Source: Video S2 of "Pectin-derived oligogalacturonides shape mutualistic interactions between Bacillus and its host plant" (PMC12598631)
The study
The authors ask how oligogalacturonides (OGs), fragments of the plant cell wall polymer pectin, act on plant immunity and on the interaction between plants and a beneficial root bacterium. They compare short OGs made by the bacterium's enzymes (OGB) with long OGs of 10 to 15 units (OGDP10-15).

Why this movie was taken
It is one of three matching movies (water control, OGDP10-15, OGB). According to the supplement's order, this one is OGDP10-15: 10 µl at 50 µg/ml applied at the root tip of a 5-day-old Arabidopsis thaliana seedling. The seedling carries UBQ10::GCaMP3, a calcium sensor whose fluorescence rises with cytosolic calcium. Single stereomicroscope view, pseudo-coloured from dark blue/purple (3000) to red (8500). Recording was at 0.5 frames per second for 6 min after application; 181 frames fit this, but no clock is printed and the application moment is not marked. The tip is not labelled. Scale bar 0.05 cm.

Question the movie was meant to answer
Does the calcium signal in the root change after this treatment, and if so when, where and how strongly?

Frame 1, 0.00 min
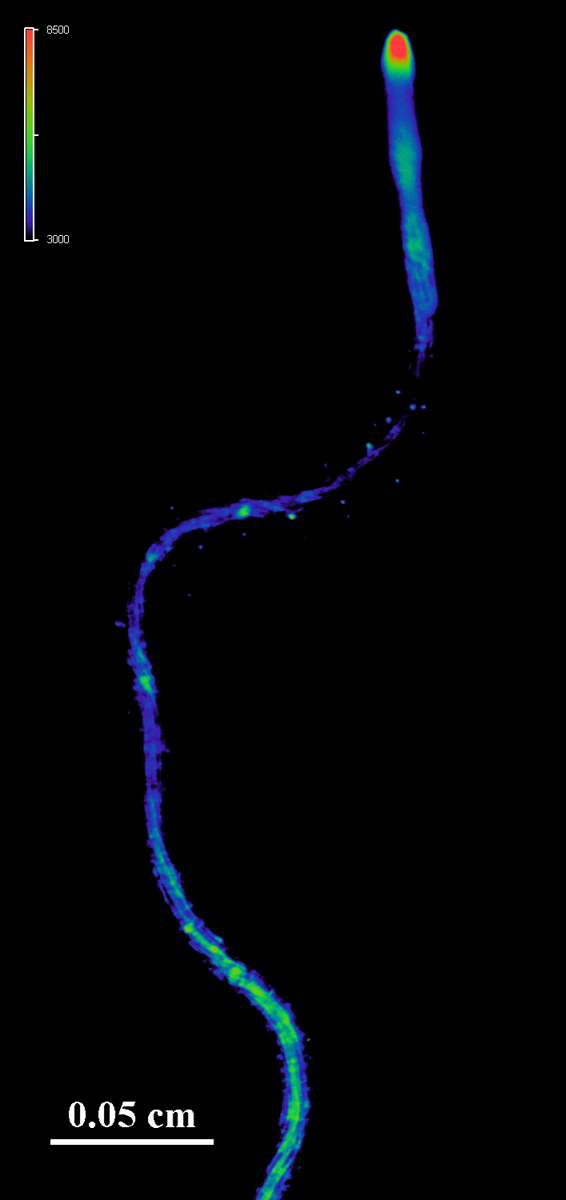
This is the primary root of an Arabidopsis seedling. Its rounded free end is almost certainly the tip, with root cap and meristem, followed by the elongation zone and then the mature root, where short lateral projections are probably root hairs. Resting plant cells keep cytosolic calcium near 100 nM by pumping it into the wall, vacuole and ER, so opening channels gives a fast rise that GCaMP3 reports as brighter fluorescence. In other work, OGs of 10 to 15 units act as damage signals: cells read them as pectin broken by an attacker, and calcium influx is among the first responses, within minutes. The experiment asks whether tip cells respond this way and whether the signal travels shootward.

At this point the tip already saturates the scale, while the elongation zone is low with two modest patches, the next stretch falls below the display floor, and the older root carries a moderate signal along its axis, probably the stele. This need not map calcium: GCaMP3 is an intensity sensor, and small, cytoplasm-rich meristem cells hold more of it than vacuolated ones. A touch response to the drop could also contribute, so I treat this as a provisional baseline. Further rises within the saturated tip would be hidden.

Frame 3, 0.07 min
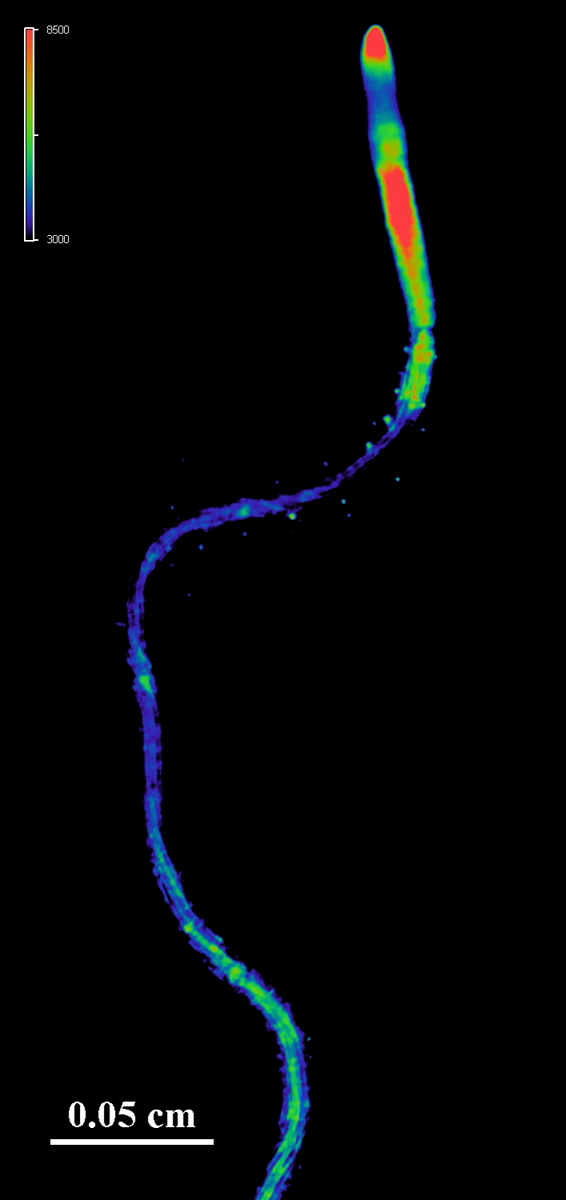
Cells of the elongation zone and young differentiation zone are flooding their cytosol with calcium. Within one 2 s step GCaMP3 climbs steeply along roughly 0.7 mm of root, and by the next the core of the elongation zone saturates the scale. The adjoining stretch with emerging root hairs, nearly invisible before, also lights up. The band just behind the tip stays low, while the mature root hardly changes, which argues against a general illumination shift.

Plasma-membrane channels probably open almost together along this zone, since a slow cell-to-cell relay would leave a visible lag. The trigger is probably the arrival of liquid rather than OG recognition: the matching water root rises in the same zone within the same 2 s. In other work, too, adding liquid alone gives Arabidopsis root tips a rapid touch transient (PMC7570281). Here the tip is displaced sideways by almost 40 µm in the first step, but the water-treated tip barely moves and responds as fast, so large bending is not needed; wetting or slight pressure may be enough. Because recording is described as following application, the first frame may already fall within the first seconds of stimulation and is not a certain resting baseline.

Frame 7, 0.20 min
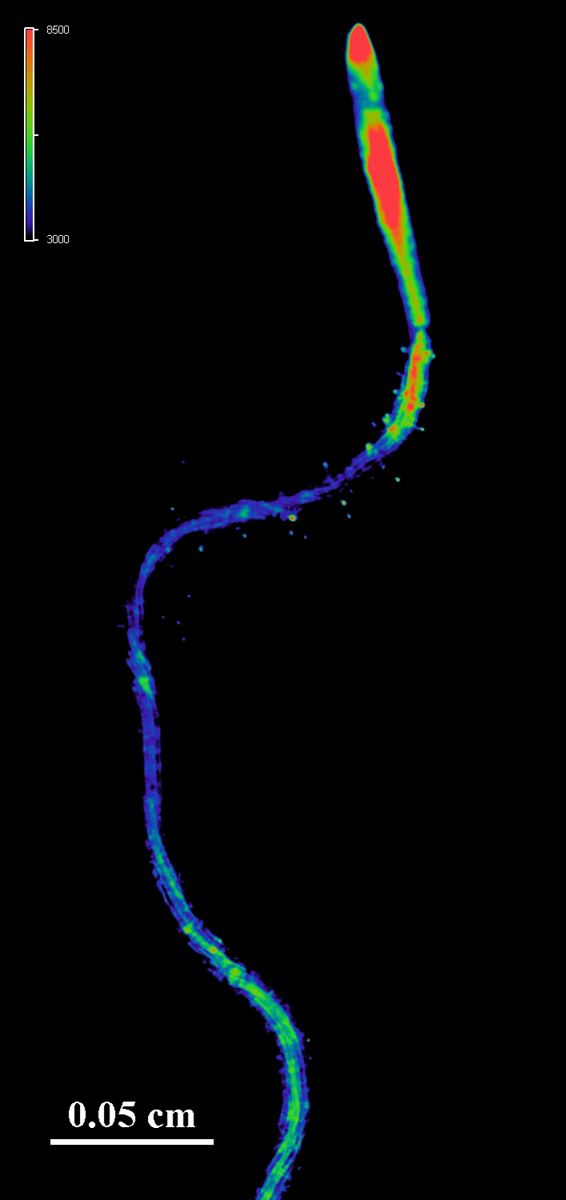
The calcium rise is now spreading outward from the zone that responded first. Toward the tip, cells at the start of the elongation zone saturate GCaMP3 within 2 to 4 s and merge with the core; the low band behind the tip then rises to an intermediate level. Toward the shoot, the root-hair zone brightens, and over about 8 s the signal advances roughly 0.15 to 0.2 mm into previously dim root, about 20 µm/s. The older root stays unchanged.

This edge lag qualifies my earlier "almost together": it fits a relay between neighbours, though slower-responding cells could look the same. Diffusing OGs are not required, because the water root spreads its first rise toward the tip and into the root-hair zone over the same seconds. The advance is far slower than the salt-triggered wave of about 400 µm/s reported in other work (cited in PMC9871814).

The older half of the elongation zone is already fading slightly, so pumps there probably begin to outpace influx. The tip continues to drift sideways, so a mechanical contribution remains possible.

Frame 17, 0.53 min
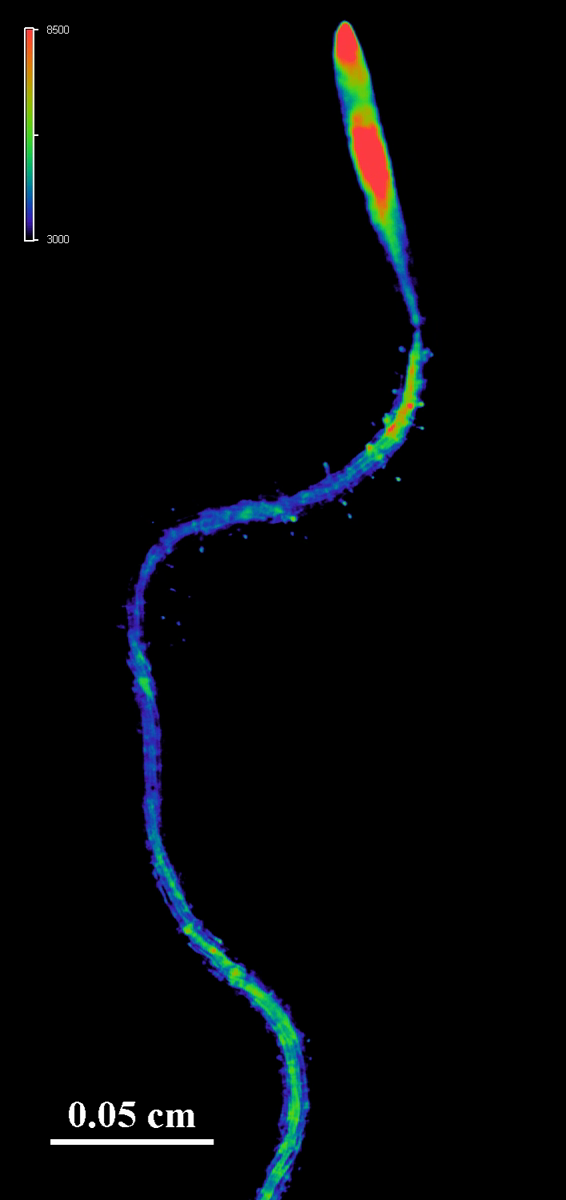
Cells in the older elongation zone are now clearing calcium from their cytosol, while those nearer the tip keep theirs high. GCaMP3 falls steeply between 0.20 and about 0.43 min in the narrow stretch before the root hairs. The saturated core withdraws from its shootward end by under 0.1 mm, and the younger root-hair zone dims too. Influx there has probably slackened, letting Ca2+-ATPases and Ca2+/H+ exchangers restore low calcium; saturation hides any decay within the core.

Shootward, the dim root just beyond the root hairs brightens gradually over 0.2 to 0.3 mm, so a weak signal still spreads as its source fades. The mature root stays steady.

By 0.53 min the band behind the tip, the core's flanks and the older part of the root-hair zone brighten again, which may begin a second rise. A touch transient followed by a slower OG response would fit this timing, but the water root's elongation zone also turns from decline to rise at about 0.53 min. A return after roughly 30 s is therefore not by itself a sign of OG perception; it may be a second phase of the reaction to the drop.

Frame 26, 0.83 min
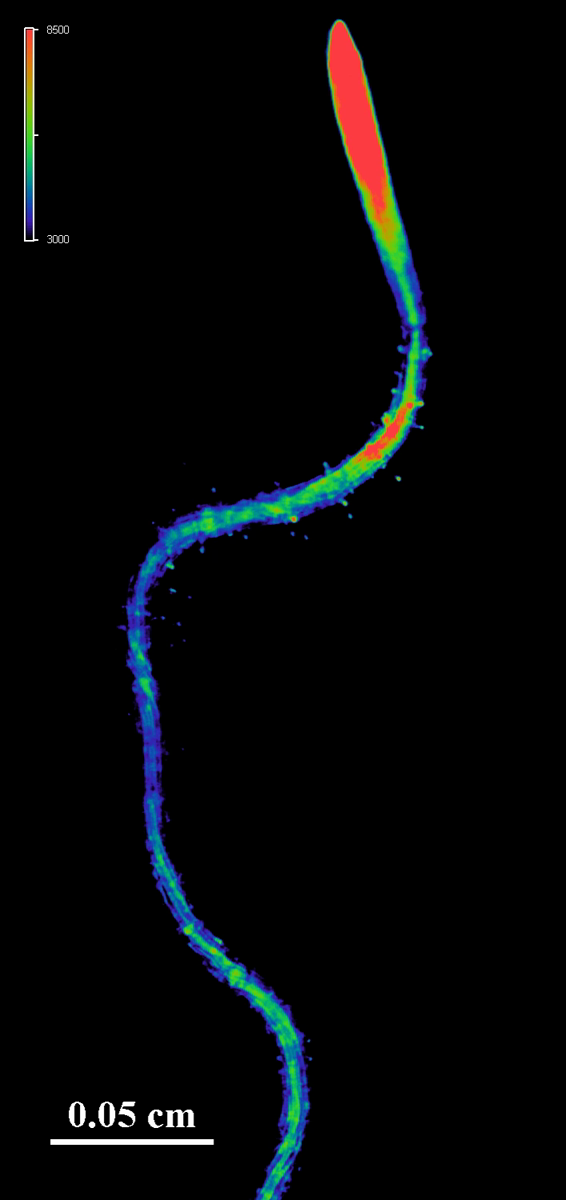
A second calcium rise is now clear: cells that had only partly recovered are loading their cytosol again, and cells that stayed modest in the first rise join them. Between 0.60 and 0.80 min GCaMP3 in the band behind the tip, probably the meristem and its transition to elongation, climbs to saturation. The tip and elongation core merge into about 0.6 mm of high signal. The narrow older elongation zone also brightens, so influx there has again overtaken the pumps.

In the root-hair zone the response has shifted to older cells: those that led the first rise stay below their earlier peak, while cells slightly farther shootward exceed theirs and saturate along up to 0.2 mm. A weaker rise moves roughly 0.5 mm into dim root over about 18 s, near 30 µm/s, which fits a relay. The mature root stays steady.

The second rise alone does not identify OG perception, because elongation-zone cells of the water root also reload between about 0.55 and 0.83 min. What differs at this time is reach: the water root shows almost no advance beyond its root-hair zone. OGs could be extending the signal shootward, but seedling variation could do the same.

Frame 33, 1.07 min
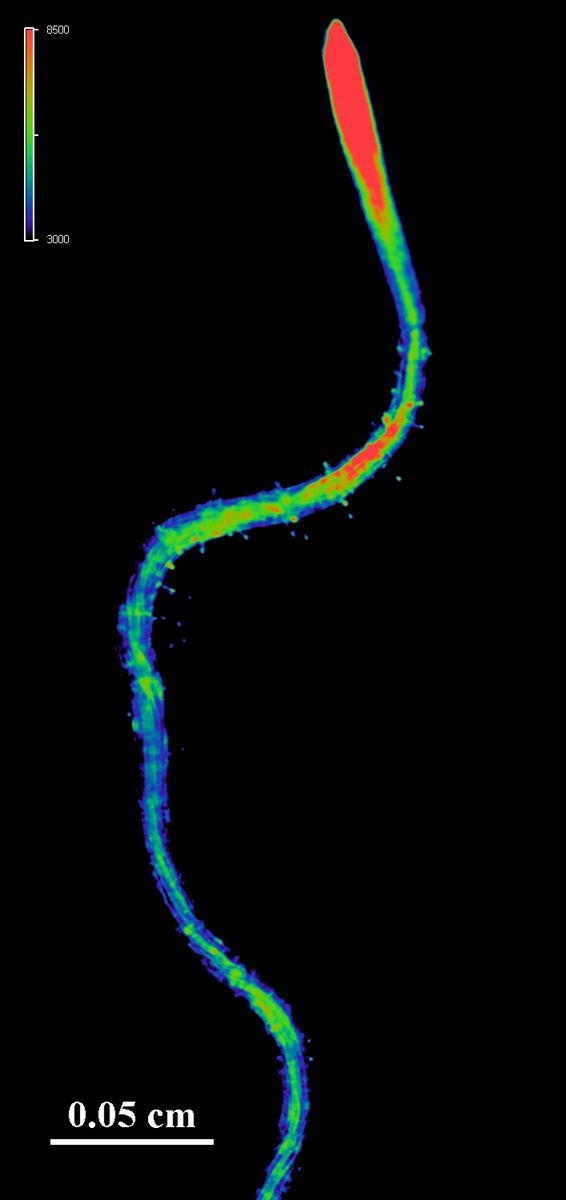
The calcium rise is now recruiting older, differentiated root well shootward of the root hairs that led it, while the older elongation zone begins to ease; the tip region behind it is still saturated. GCaMP3 climbs first in the stretch just beyond the saturated root-hair centre, then around the bend by about 0.93 min, then farther shootward by 1.00 to 1.07 min. That covers roughly 0.7 mm in 14 s, near 50 µm/s, faster than my earlier estimates, though dim cells crossing the display floor make the front approximate.

Outer cell files that were barely detectable now appear, and some elongated cells and a root hair brighten more than their neighbours, so epidermis and probably cortex respond unevenly, cell by cell. Unaided diffusion of OGs over this distance would take far longer, which favours a relay, unless liquid carried them along the surface. The water root sends no comparable front into its mature root at this time, so this rapid reach is a candidate OG effect, though each treatment is represented by one seedling.

The slight dimming of the older elongation zone suggests pumps are catching up there. Part of the mature root about 3.6 mm from the tip also starts to brighten modestly, just ahead of the visible front.

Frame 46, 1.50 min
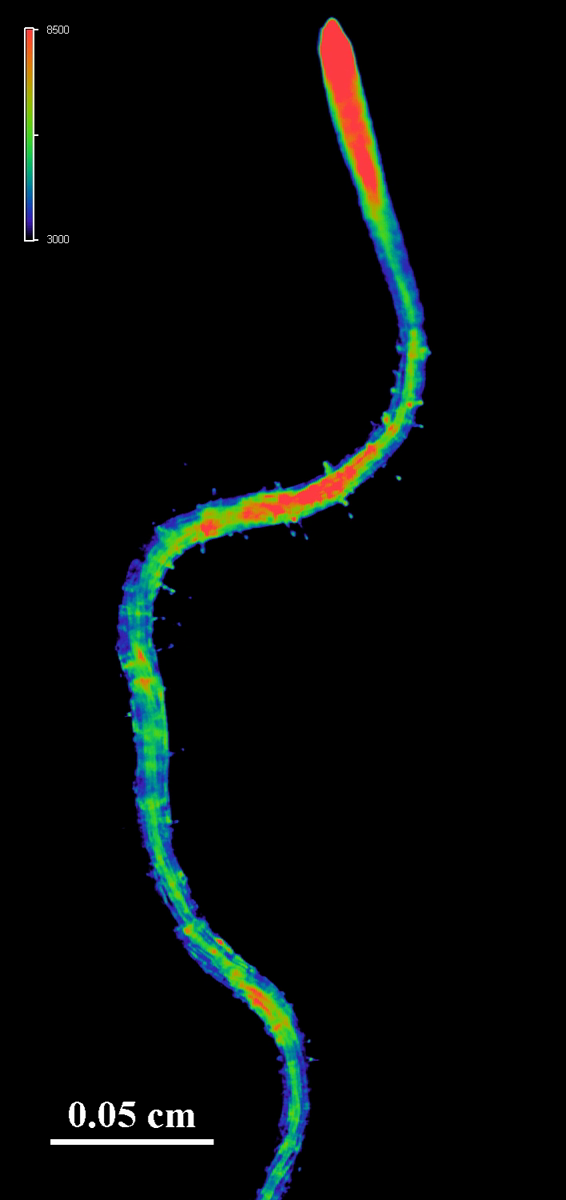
The calcium response is now travelling through the root as a pulse, with mature cells loading their cytosol while younger cells behind them clear theirs. In the root-hair zone, the saturated GCaMP3 centre moves shootward: its older edge gains roughly 0.3 mm in 26 s (near 10 µm/s), while its tipward end falls well below saturation. Pumps there probably now outpace influx. The older elongation zone keeps dimming and the flanks of the tip core narrow, although saturation still hides its centre.

Beyond the bend, the mature root brightens gradually along more than 1 mm, without a sharp front. More outer cell files cross the display floor, and a few surface cells, probably epidermal, approach saturation from about 1.37 min. An older patch also rises by 1.20 min, while the stretch before it is still climbing. My relay along neighbours therefore does not explain everything: a faster signal, perhaps vascular or hydraulic, or liquid spreading along the surface, could recruit cells whose own calcium rises slowly. The oldest visible root changes little.

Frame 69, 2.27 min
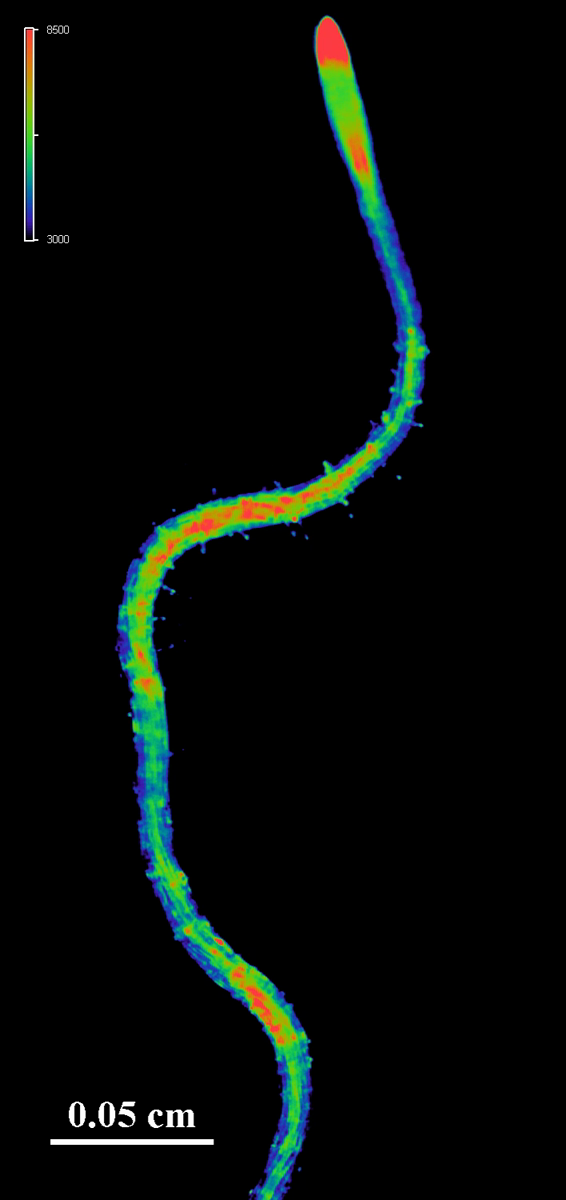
The root tip is now restoring low cytosolic calcium, while older root is still responding. Behind the tip, GCaMP3 in the probable meristem and transition zone drops below saturation by 1.77 min and keeps falling, leaving the apex and the elongation core as separate bright regions. The core shrinks from both ends to a small remnant. This band saturated last yet cleared first, so pumping and channel closure probably differ by zone. The apex was saturated at the start, so its persistence says little about calcium.

In the root-hair zone, the pulse's tipward end retreats about 0.3 mm as cells entering the bend brighten. The zone of highest signal moves about 0.45 mm shootward in 46 s, near 10 µm/s, much as before, but less of it saturates: the pulse is weakening rather than slowing.

The older patch also enlarges, although the stretch between it and the bend stays modest or dims slightly. That supports a second local response rather than one continuous wave; its trigger remains unknown.

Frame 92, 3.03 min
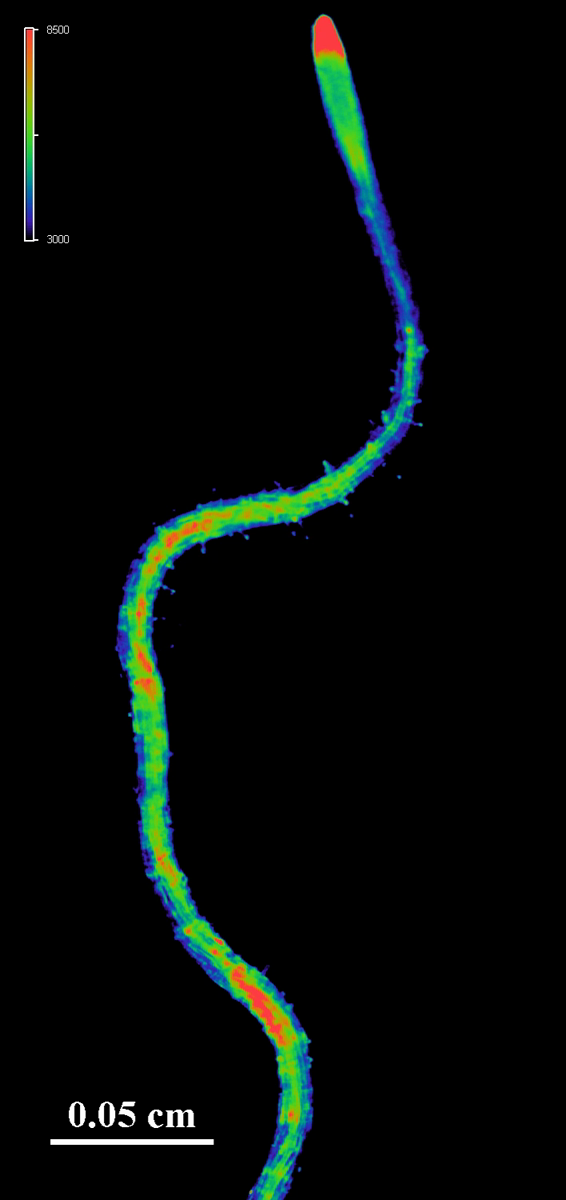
Calcium recovery is moving shootward through the young root while the mature root is still loading. In the elongation core, the last saturated GCaMP3 falls below the ceiling by about 2.4 min and keeps fading. This decline over tens of seconds contrasts with the 2 s onset, as expected if pumps clear calcium more slowly than channels admit it. The older elongation and root-hair zones also dim, especially in outer cells, but remain above their starting level at most positions, so recovery is incomplete.

The pulse is now passing the first bend. Its highest point moves roughly 0.6 mm shootward, about 13 µm/s, while the tipward side of the bend fades behind it and the signal drops mostly below saturation. Ahead, the previously modest stretch of roughly 0.5 mm brightens gradually along most of its length, joining the pulse to the older patch. A relay meeting a local response would fit, but so would cells responding late to a shared signal.

The older patch intensifies, and the oldest visible root, which changed little until now, rises modestly too. The response therefore probably extends beyond the field.

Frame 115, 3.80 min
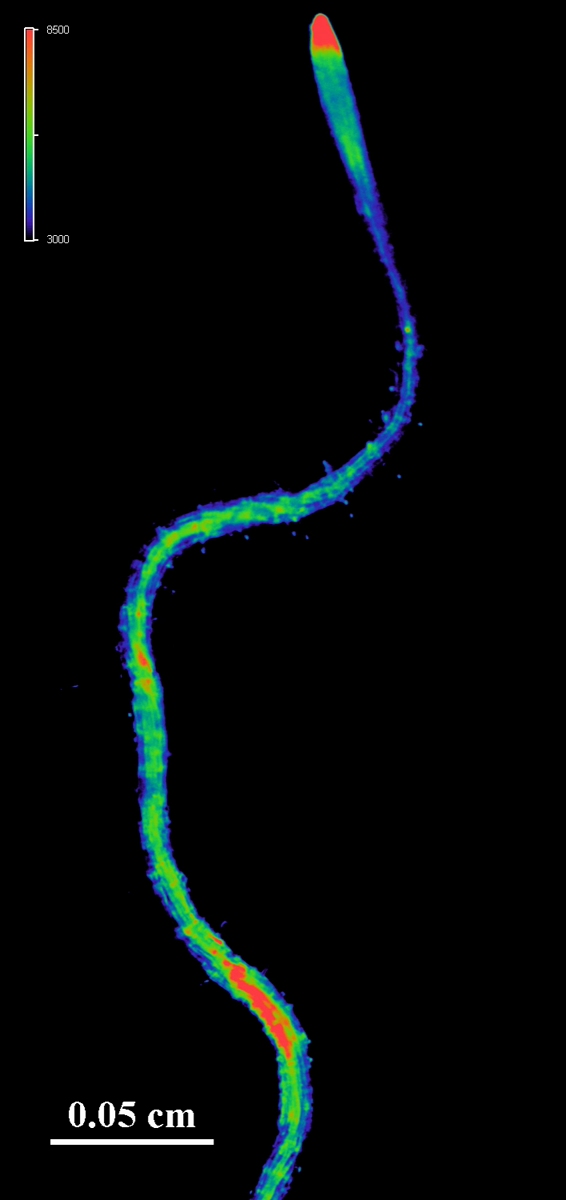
The shootward calcium pulse is completing its passage through the middle of the root, lower than before, and most cells behind it are now clearing. Around the first bend GCaMP3 drops below saturation first on the tipward side, then farther along. Cells beyond the bend reach their maximum later, at about 3.1 to 3.3 min near 3 mm from the tip, and then fade without saturating. So the pulse weakens as it travels instead of stopping at the bend: its crest covers about 1.6 mm from the root-hair zone at a fairly steady 12 µm/s. Less influx per cell, or relatively stronger pumping in older cells, could explain the falling height. Whether it enters the older patch cannot be told, because that patch was already active.

The older patch behaves differently: its saturated centre lengthens from roughly 0.2 to 0.3 mm while its tipward neighbours dim. This argues against bleaching as the sole cause of the wider decline and points to continued local influx or weaker clearance there.

The elongation and root-hair zones keep fading, including the hairs, although one small spot in the root-hair zone stays bright, perhaps a single slow-recovering cell.

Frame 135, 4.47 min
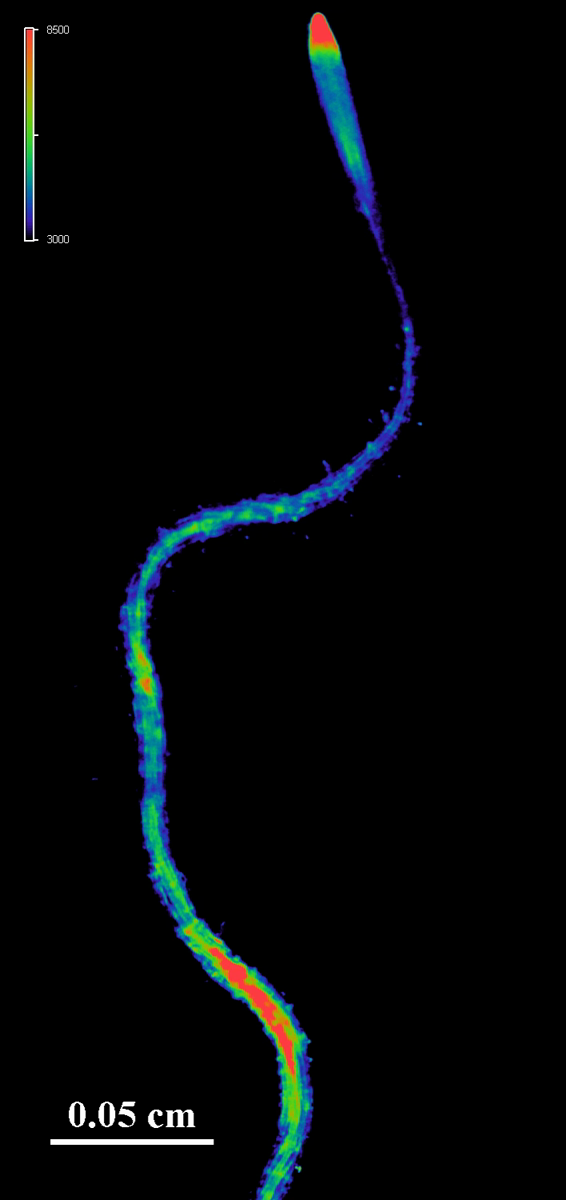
Cells in the young root are now close to resting calcium, while the older patch still holds a high load. In the older elongation zone, GCaMP3 falls steadily until outer cell files drop below the display floor, leaving only a thin central thread by 4.47 min. The root itself has not narrowed; cells there are returning to very low signal, about four minutes after the first rise. The root-hair zone follows more slowly, and its persistent bright spot fades too, which fits slow clearance in one cell or a small group.

Just beyond the first bend, the last near-saturated cells fade in place. They were brighter than their neighbours from the start, so they probably hold more sensor or cytoplasm, and their persistence does not mean that the pulse halted there.

The older patch instead lengthens at both ends, to about 0.45 mm, at only 1 to 2 µm/s. Neighbouring cells are probably being recruited slowly, or crossing the ceiling as a broader local rise deepens. Growth in both directions argues against simple shootward travel from the tip.

